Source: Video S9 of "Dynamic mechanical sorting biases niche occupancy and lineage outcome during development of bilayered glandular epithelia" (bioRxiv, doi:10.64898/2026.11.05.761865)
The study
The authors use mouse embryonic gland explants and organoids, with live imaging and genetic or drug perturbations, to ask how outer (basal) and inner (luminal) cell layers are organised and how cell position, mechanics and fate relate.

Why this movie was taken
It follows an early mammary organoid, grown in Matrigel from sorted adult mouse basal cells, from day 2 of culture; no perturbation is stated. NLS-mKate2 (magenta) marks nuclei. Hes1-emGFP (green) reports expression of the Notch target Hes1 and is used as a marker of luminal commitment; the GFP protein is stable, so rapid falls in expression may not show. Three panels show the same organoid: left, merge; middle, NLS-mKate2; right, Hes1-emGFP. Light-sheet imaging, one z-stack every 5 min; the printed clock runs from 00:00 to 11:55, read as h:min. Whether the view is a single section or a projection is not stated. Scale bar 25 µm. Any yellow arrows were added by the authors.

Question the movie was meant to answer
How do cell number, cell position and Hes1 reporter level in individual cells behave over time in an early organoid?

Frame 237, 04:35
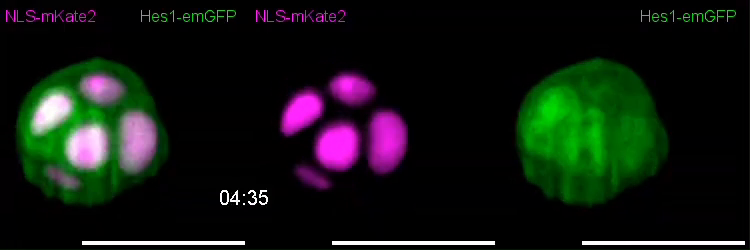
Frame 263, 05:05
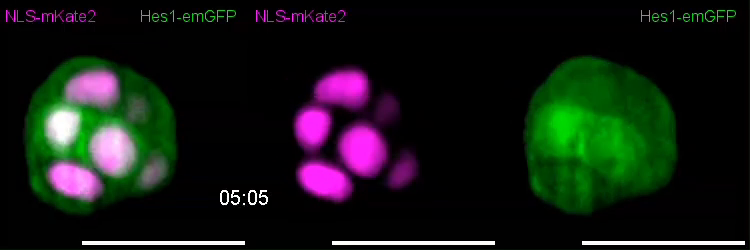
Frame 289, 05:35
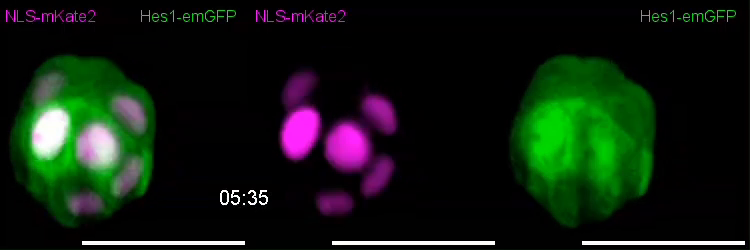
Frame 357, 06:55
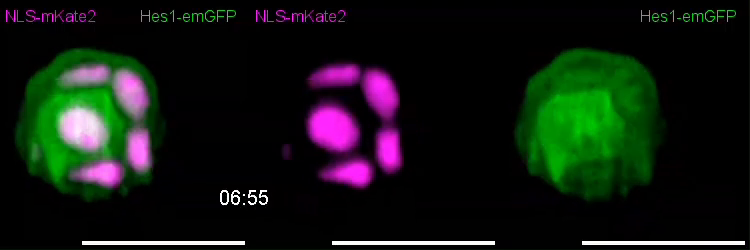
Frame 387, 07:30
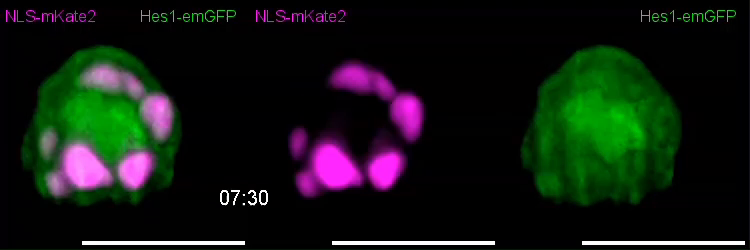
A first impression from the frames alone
The Hes1-high cells may become enclosed because low-Hes1 neighbours divide and spread over them. Seen: outer mitoses at 04:40 and 05:10 are followed by flattened peripheral nuclei. One spreads above the flank nucleus by 05:45-06:05. A thin nucleus lies outside the Hes1-high region on the flank by 07:00-07:05. The flank nucleus changes from elongated along the edge (04:35) to rounded (05:05) and flattens against the rounding mitotic cell (05:25). Inference: internalisation could be passive, with outer daughters crawling over a less matrix-spread cell, as opposed to active inward migration by the Hes1-high cell. Turning of the cluster could give the same picture in one view.

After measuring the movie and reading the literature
Low-Hes1 neighbours may cover a luminal-fated cell
In one tiny mammary organoid, a low-reporter rim forms outside one of two high-Hes1 cells after its neighbours divide, but no test shows that division causes this, and the other high-Hes1 cell was already deep before any division seen in this view.

The decisive tests, 3D tracking with a membrane label and a division block, cannot be run on this movie, so the cause of enclosure is untested.

An 8-cell mammary organoid grows towards 16 cells while two cells hold a high Hes1 reporter level. The proposal is that they become inner cells because low-Hes1 neighbours divide and spread over them.

The events are largely there for one of the two cells. A right-hand cell enters mitosis at 04:40, and cells above and below the flank Hes1-high cell at 05:10. The flank nucleus rounds up (aspect ratio 1.64 to about 1.1) and lies deeper (4.4 to 6.4 µm). Low-Hes1 nuclei then become flatter and closer to the edge. From 06:35 a low-GFP rim lies outside the Hes1-high region, reaching 3-4 µm by 06:55, with a thin nucleus in it by 07:00.

Several measurements count against the causal reading. About half the inward shift is undone by 05:55-06:20. The nucleus said to spread over the flank nucleus sits beside it. High-GFP contact with the free edge was already absent before the flanking mitoses, returned at 06:05-06:20, and only then disappeared. Rims of about 3 µm had appeared briefly before. The flank nucleus leaves the section at 06:20-06:25, before the rim forms, and the new thin nucleus enters from out of plane. Most directly, the other Hes1-high cell, one of two, was already 9-10 µm deep for much of 03:10-04:20, before any mitosis in this view and on the 8-cell plateau of the published tree. Division was not needed for that cell, if the section represents the 3D arrangement.

Turning alone is not a clean answer either. The cluster turns and the section area falls by about 13%, but frame similarity is normal while the rim builds. A second organoid, in stills, shows thin low-Hes1 nuclei outside Hes1-high ones within two hours of its division wave; nuclei there are not tracked.

The paper plots distance to the basement membrane by Hes1 class and shows that adhesion and contractility differences sort cells. The passages read do not ask whether daughters cover the cell. In epidermis, active Notch lowers integrin-β4 and increases exit from the basal layer, and stratification continues when proliferation is inhibited. Ordinary sorting with mitotic disturbance is the best inference (0.45); section effects alone 0.30; division as driver 0.12.

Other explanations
1) Division-driven passive covering (0.12). For: order of events in 1 of 2 Hes1-high cells here and in organoid B stills. Against: 1 of 2 Hes1-high cells was deep first, 7.7±0.5 µm (01:45-02:45) then 9.2±0.7 (02:50-04:35), before any mitosis in view, on the 8-cell plateau of the organoid A tree; edge exposure was larger an hour after the mitoses than during them; no daughter was followed onto the flank cell.
2) Turning or section change as sole cause (0.30). For: flank nucleus leaves the plane, area falls, similarity 0.87 at 06:20 (10th percentile 0.91), best rotation 20-30° for many 30-min pairs around 04:30-04:50 and 06:00-06:25. The two Hes1-high nuclei stay 7.3-8.6 µm apart (04:30-06:15) while their axis swings, so part of the shift is shared. Against: they were nearer, 5.5-6.3 µm, at 02:45-04:15, so not rigid; while the rim builds (06:25-07:05) similarity is normal, 0.93-0.96, and 06:20/06:25 frames match those 30 min later at 0.81-0.85 after a 20-25° turn; the arc window (90-252°) is wide enough for such a turn.
3) Active inward migration (0.13). For: the central cell deepened before division. Against: no sustained inward path for the flank nucleus.
Light-sheet stripes and bright edges may distort rim values.

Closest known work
Nearest opened: the source preprint, same system and sorting logic; it does not test covering by dividing neighbours.
PMC13120672 (opened, passages): mosaic integrin-β4 loss raises epidermal delamination; active Notch lowers integrin-β4 and raises delamination, with cells leaving without dividing. Differs in tissue.
PMC8163813 (opened, passages): crowding proposed to drive delamination in early epidermis, yet stratification continued with proliferation inhibited. Closest on division versus other causes; differs in tissue.
PMC12324399 (opened, passages): re-insertion of daughters drives neighbour exchange in intestinal organoids; no internalisation or fate.
PMC4696517, PMC11520972, PMC8982894: abstracts only.
Left as new: only the timing of a rim over one Hes1-high cell relative to neighbouring mitoses, without causal proof.

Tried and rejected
Tracking the flank nucleus past 06:20 (leaves section). Parentage of the 07:00 thin nucleus (enters from out of plane). First similarity script crashed, redone. S6 and S8 as repeats (wrong stage). High-GFP edge arc as smooth closure: noisy and non-monotonic; rim thickness was added and proved variable too. An earlier draft called the inward shift 'mostly' temporary and shared; the numbers support only about half undone and partly shared.

